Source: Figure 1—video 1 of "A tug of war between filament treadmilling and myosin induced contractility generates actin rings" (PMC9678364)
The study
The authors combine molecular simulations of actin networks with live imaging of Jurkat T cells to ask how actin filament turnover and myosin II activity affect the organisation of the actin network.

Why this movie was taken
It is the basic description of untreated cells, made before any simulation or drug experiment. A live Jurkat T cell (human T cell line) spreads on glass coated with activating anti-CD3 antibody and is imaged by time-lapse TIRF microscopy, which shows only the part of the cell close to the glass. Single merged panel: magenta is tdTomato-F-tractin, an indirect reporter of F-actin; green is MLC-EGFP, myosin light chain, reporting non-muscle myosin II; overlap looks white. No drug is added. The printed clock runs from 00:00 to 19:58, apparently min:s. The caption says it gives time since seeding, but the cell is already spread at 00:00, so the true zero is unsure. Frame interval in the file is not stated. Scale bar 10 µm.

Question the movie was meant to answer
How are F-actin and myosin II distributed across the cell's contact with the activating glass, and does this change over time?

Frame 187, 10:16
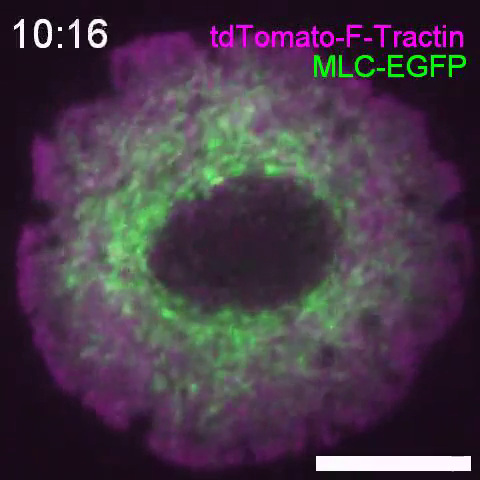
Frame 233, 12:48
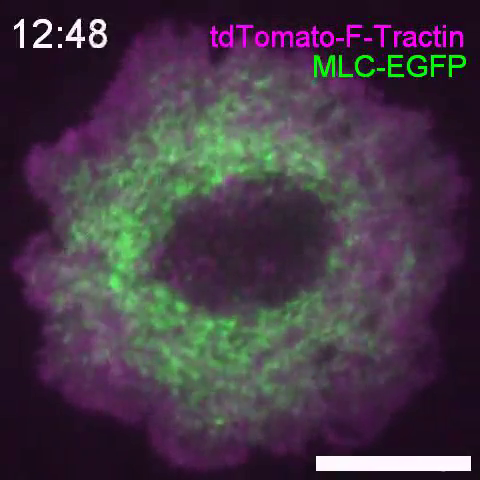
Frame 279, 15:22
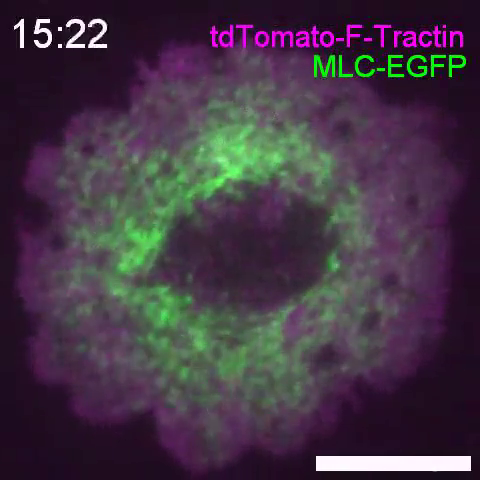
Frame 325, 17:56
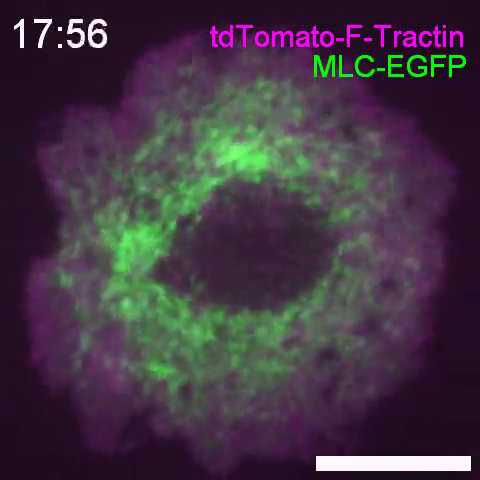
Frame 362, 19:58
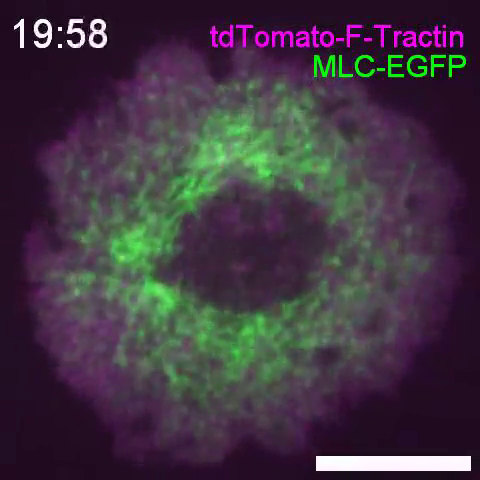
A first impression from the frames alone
The late ring resolves into two dense myosin foci joined by a straightened band. Seen: from about 14:12 to 19:22 MLC concentrates at the left end and top. A narrow slanting band joins them along the upper-left inner border, which becomes straighter, while the right side stays poor in MLC. Strands extend from the left focus toward the retreating rim around 16:32-17:38. Known: with slower turnover or stronger motors, actomyosin networks can collapse into clusters. Inference: as the flow weakens late in the movie, the ring may locally drift toward clusters joined by tensioned links. The same cell would then show ring-like and cluster-like regions together.

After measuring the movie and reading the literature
Uneven myosin ring is old, not late clustering
In the one T cell filmed with labelled myosin, two bright myosin patches are present late on, but one was there from the start, and bright patches do not follow where the inward flow is slow, so a drift from ring to clusters is not supported.

Several tests cannot be run here: there is one cell with labelled myosin, no membrane marker, and no measure of actin turnover or tension. The sector-flow test that could be run came out against the proposed cause.

When a T cell spreads on activating glass, its actin forms a ring whose inner part carries myosin II. The first reader saw this ring, late on, resolve into two dense myosin foci joined by a straightened band, and suggested that weakening flow lets a ring drift toward clusters.

The picture is partly right. In green alone, top and left maxima appear in 9 of 9 sampled frames from 265 to 361. Only the top one is newly strong, rising from about 1.5 to 2.0 times the ring mean. The left one holds 1.8-1.9 in all eight time bins, and the right side is poor from the start. A band between them shows in four of the last five sampled frames. The border there does straighten after 12 min, but it was as straight early on, and the upper-right border flattens as much. Whole-ring unevenness partly recovers after 10 min but stays below its starting value. Some of the late greenness is display.

Inward flow really slows, from 17.5 to 4.8 nm/s for myosin. But late sector speed does not correlate with myosin (rho 0.12, rotation p 0.80), and neither prior speed nor slowdown predicts later gain. The left focus is not slow, and the equally slow upper right does not condense. Evidence the other way: the top sector is slowest of five in 6 of 8 windows, flow converges at both foci, and bright sectors were slow in the first minutes. One cell gives the test little power.

The better reading for this cell is an already lopsided ring whose hot spots wax and wane, with flow continuing through them, while the dark centre closes about 2 µm from its left end. That this advance reshapes the border is inference; the cause of the bias is untested.

Figure 1 of the source shows an early snapshot with the bright left end; its simulations show mixed clusters and rings, the nearest known result. Turnover-dependent myosin clustering is known in yeast, and late loss of synapse symmetry in T cells. Neither other live movie opened carries myosin. What is left as new is one sector of one cell.

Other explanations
(1) Flow-dependent drift from ring to clusters, the first reader's idea (about 8%). FOR: flow slows more than threefold; the top sector is slow in most windows; bright sectors are slow early (0-60: rho=-0.65, rotation p=0.01; frames 81-130: -0.46, p=0.03 without rotation null). AGAINST: the reader's own refuter came out against it. Late speed vs MLC rho=0.12, rotation p=0.80; prior speed vs later change -0.08, p=0.63; slowdown vs change -0.04, p=0.83; sub-windows 258-310 -0.26, p=0.34 and 310-362 -0.09, p=0.65. Pooled convergence vs MLC is slightly negative, -0.14. Upper right is as slow (1.6 nm/s) without condensing (1.43x), the left focus is not slow (4.9). Limits: one cell and correlated sectors give low power, and flow is not turnover.
(2) Closer membrane contact or thickness in TIRF (about 10%, top only). FOR: both channels bright at the top. AGAINST: left focus has F-tractin near ring mean. Membrane-marker test cannot be run.
(3) Display: magenta fades while its background is lifted (6 to 33 grey levels), making late frames greener. This does not make green-channel foci: green background stays about 11 and late saturation in sampled frames is at most 0.1%. Early green saturation (to 1.6%) can only understate early contrast.
(4) Focus drift: unlikely; dark-centre level and background steady from about 3 min.
(5) Tension-bearing link: cannot be tested without ablation; straightening is not specific to it.

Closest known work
Nearest, opened: PMC9678364 (source), simulated mixed cluster-and-ring state at intermediate treadmilling; same concept, but simulation only. Also opened in passages: PMC7049817, T cell synapse symmetry kept by WASP foci and in-plane tension and lost by 20 min; similar time scale, but actin foci of a different kind in migratory T cells, and cell elongation rather than myosin patches. PMC5560663, organised or disorganised myosin-decorated arcs in primary T cells depending on ligand; no late foci in the passages read. PMC5584170, yeast cytokinetic rings forming myosin clusters when actin turnover stops; drug-induced, different ring. Seen in search only: PMC3421155, PMC4355629. Left as new: only a description of one sector of one untreated cell gaining MLC late.

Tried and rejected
Duplicate frames: none. Ring-wide condensation: no rise above the starting level, though a partial rise after 10 min. Flow by 2D correlation and by radial correlation with synthetic control; lag 12 underestimates fast flow and was dropped. Pooled sector-time correlations mix in the global slow-down, so replaced by within-window tests with a rotation null. First hole outline was ragged, so border shape was taken from rays, noisy on the right. Not run: strand extension. Cannot be run: membrane marker, turnover, tension, second MLC cell.

